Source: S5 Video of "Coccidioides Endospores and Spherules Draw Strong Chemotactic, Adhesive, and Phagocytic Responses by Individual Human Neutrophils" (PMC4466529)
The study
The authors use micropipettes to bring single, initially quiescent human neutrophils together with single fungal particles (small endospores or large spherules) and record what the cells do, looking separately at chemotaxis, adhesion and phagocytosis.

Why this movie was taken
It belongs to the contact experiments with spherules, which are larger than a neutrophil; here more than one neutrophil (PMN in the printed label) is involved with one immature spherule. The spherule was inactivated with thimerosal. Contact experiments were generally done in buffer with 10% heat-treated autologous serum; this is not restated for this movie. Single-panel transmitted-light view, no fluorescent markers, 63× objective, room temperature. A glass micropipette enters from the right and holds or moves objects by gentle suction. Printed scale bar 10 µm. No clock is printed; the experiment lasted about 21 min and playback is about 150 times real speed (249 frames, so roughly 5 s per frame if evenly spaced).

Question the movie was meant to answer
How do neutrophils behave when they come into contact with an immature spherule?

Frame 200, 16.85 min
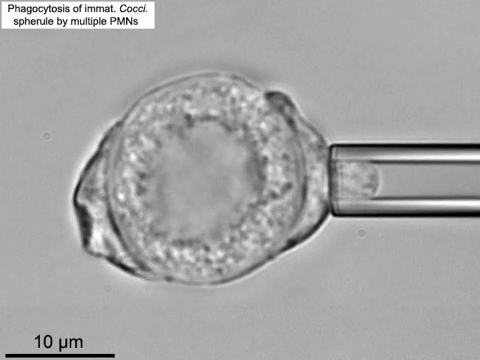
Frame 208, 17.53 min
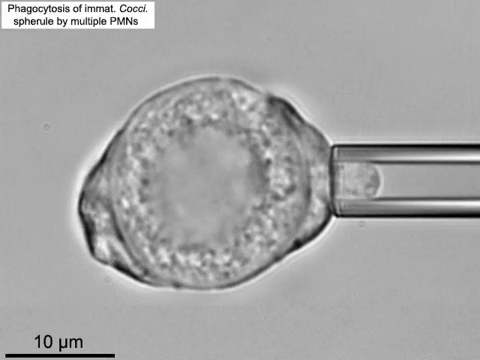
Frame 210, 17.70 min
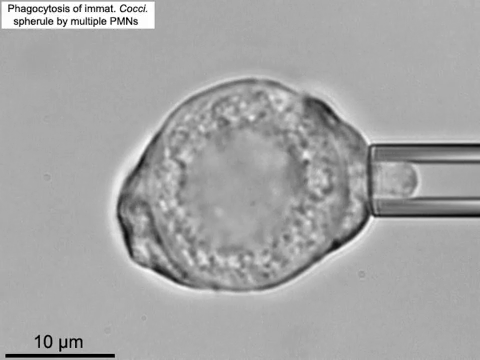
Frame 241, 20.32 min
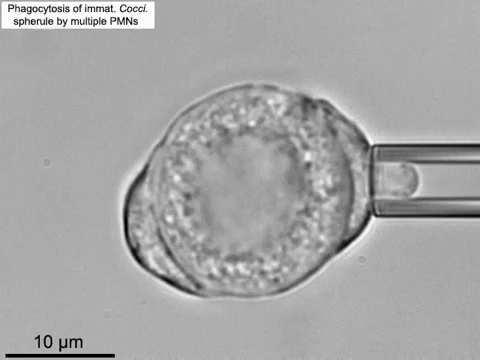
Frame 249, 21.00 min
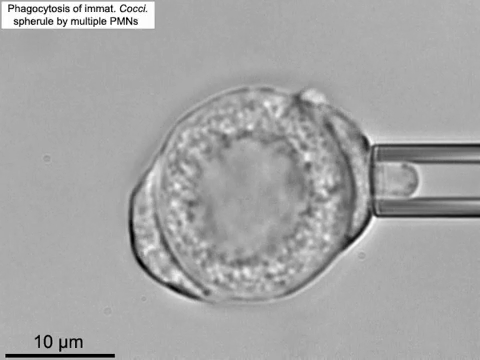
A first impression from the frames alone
The spherule keeps turning after the second pipette is gone, apparently in the direction opposite to elastic recoil. Seen: after release at 16.85 min the assembly has one support, yet the notes measure a sideways shift of about 0.5 µm by 17.53 min and turns of about 4° and then 3° by 21.00 min. In the sheets the freed second cell continues in the sense of the operator's last imposed roll (15.33–15.58 min), which seems opposite to the 2.96–8.4 min turn. A passive elastic first cell should swing the load back. Inference: the first neutrophil exerts a slow active torque, or its stressed cortex creeps and remodels. This is cleaner than the early turn, where a second pipette could contribute.

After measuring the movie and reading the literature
Lone neutrophil slowly turns the spherule it holds
In one recording, a fungal spherule left hanging on a single pipette-held neutrophil turned a further 10 degrees in about four minutes without springing back; spherules hanging on single neutrophils in two of the paper's other movies also turned, in no fixed pattern, and what drives the turn was not tested.

First, what could not be tested: the cause. There are no flow tracers (the background rings are fixed dirt), no inhibitor and no inert-cell control, and this is one event in one movie.

When the left pipette lets go at about 16.8 min, the spherule hangs on one neutrophil that has spread over its right side and is held by the right pipette. The load does go on turning. Granule tracking, which recovered a synthetic 3° turn, gives 10.0° counter-clockwise over frames 200-249; a direct match of those two frames agrees. The first reader's 7° was low. The pipette walls do not rotate.

The direction claim holds. The operator's last roll was about 18.5° counter-clockwise and the early turn 17° clockwise. An elastic cell should swing back clockwise; the change across release was about +0.2°, although a tug at frame 198 could hide a small recoil. The turn paused for about 40 s and then reached 4.7° per minute, if frames are evenly spaced. An earlier fast phase partly overlaps an operator move at 208-210 and is weaker evidence.

Both rims of the neutrophil turn with the spherule while the pipette mouth stays put, so in the focal plane the cup is not crawling round its target. The spherule is also drawn 0.65 µm towards the pipette. Uneven reshaping of the cell between cup and pipette is the simplest inference, at about 50%.

Other movies limit that claim. Turning was measurable in 2 of 3 (S3, S6); S4 failed to track. S3 sways by about 8° either way, with changes up to 7.1° counter-clockwise and 10.7° clockwise in 4.1 min, so this turn is near the top of that range but not outside it. S6 turns 4.6°, slows and stalls, as passive creep would. None shows a fixed direction. Glass-held, a spherule did not turn in a very short control of 7 frames. A transient drop in image match at frame 211 and jitter at 226-227 leave room for some tilt, flow or vibration.

The paper does not mention turning in the passages read. Figs 5 and 6 show displaced spherules without comment; its trajectories are axial. Cortical tension as the puller of targets is its own explanation, a related model is axisymmetric, and macrophage work notes a torque on ellipsoidal targets. What is left as new is one measured turn: real, modest, cause untested.

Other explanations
1. Passive viscous creep of cell 1 under residual stress: fits the first minutes and fits S6 (decelerating after handling). Against: in S5 a pause of about 40 s, then faster turning. About 18%.
2. Buffer flow or vibration: no tracers (background rings are fixed dirt); chamber is open at two sides; jitter of 1-1.5 px in y is seen. Only an unmeasured order-of-magnitude drag estimate speaks against it (tens of µm/s needed). About 14%.
3. Gravity sag coupled into an in-plane turn: the paper says spherules tend to sink out of focus; the dip in match at frame 211 allows some tilt. Gravity alone acts along the optical axis. Sharpness constant. About 9%.
4. Elastic recoil: from the last roll it should be clockwise; not seen, though tugging at frame 198 could hide a small part. A longer memory is not excluded: the final angle, about +19 to +20° relative to frame 164, happens to equal that of frame 32. About 3%.
5. Freed second cell: retracts its upper rim but has nothing to push on. About 3%.
6. Pipette motion or tracking artefact: opposed by checks. About 3%.

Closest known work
Nearest opened: PMC4466529 (source, passages): same cells; push-out, pull-in and flattening, inward motion attributed to cortical tension. Left as new: the measured in-plane turn of one singly supported spherule, unplotted there.
PMC8585483 (opened, passages): macrophage forces on beads; says the force balance gives ellipsoidal targets a net aligning torque. Same: a phagocyte turns a target. Differs: macrophage, aligning of elongated targets, no pipette-held large sphere.
PMC3029235 (opened, passages): neutrophil model, cortical tension pulls target in; axisymmetric, so no turning.
PMC3551912 (opened, passages): same kind of assay; no target rotation found.
PMC5638882, PMC11596049, PMC9822988: search openings only; the first concerns rotating nanorods in endocytosis, the other two mention no rotation.
Nine searches of titles and abstracts found no report of this specific turn; that is weak evidence of absence.

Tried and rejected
Automatic circle fit failed (radius at search limit); centre taken by eye, then tracked. First script crashed. Chain failed at operator moves (164-167, 182-184; correlation 0.2-0.6); re-registered stepwise, with 164-167 still approximate (0.69-0.72). First run on other movies returned nothing; rerun. S4 and the end of S6 (many failed steps) are not used as numbers, nor is the S6 jump at 150-152 (+4.7°, r 0.66 at 150), just before a third cell is seen arriving by pipette. Lumen-texture tongue length was unreliable at 211-222 and not used. Crawling of the cup round the spherule rejected in the focal plane only, because both rims turn with it (read by eye).

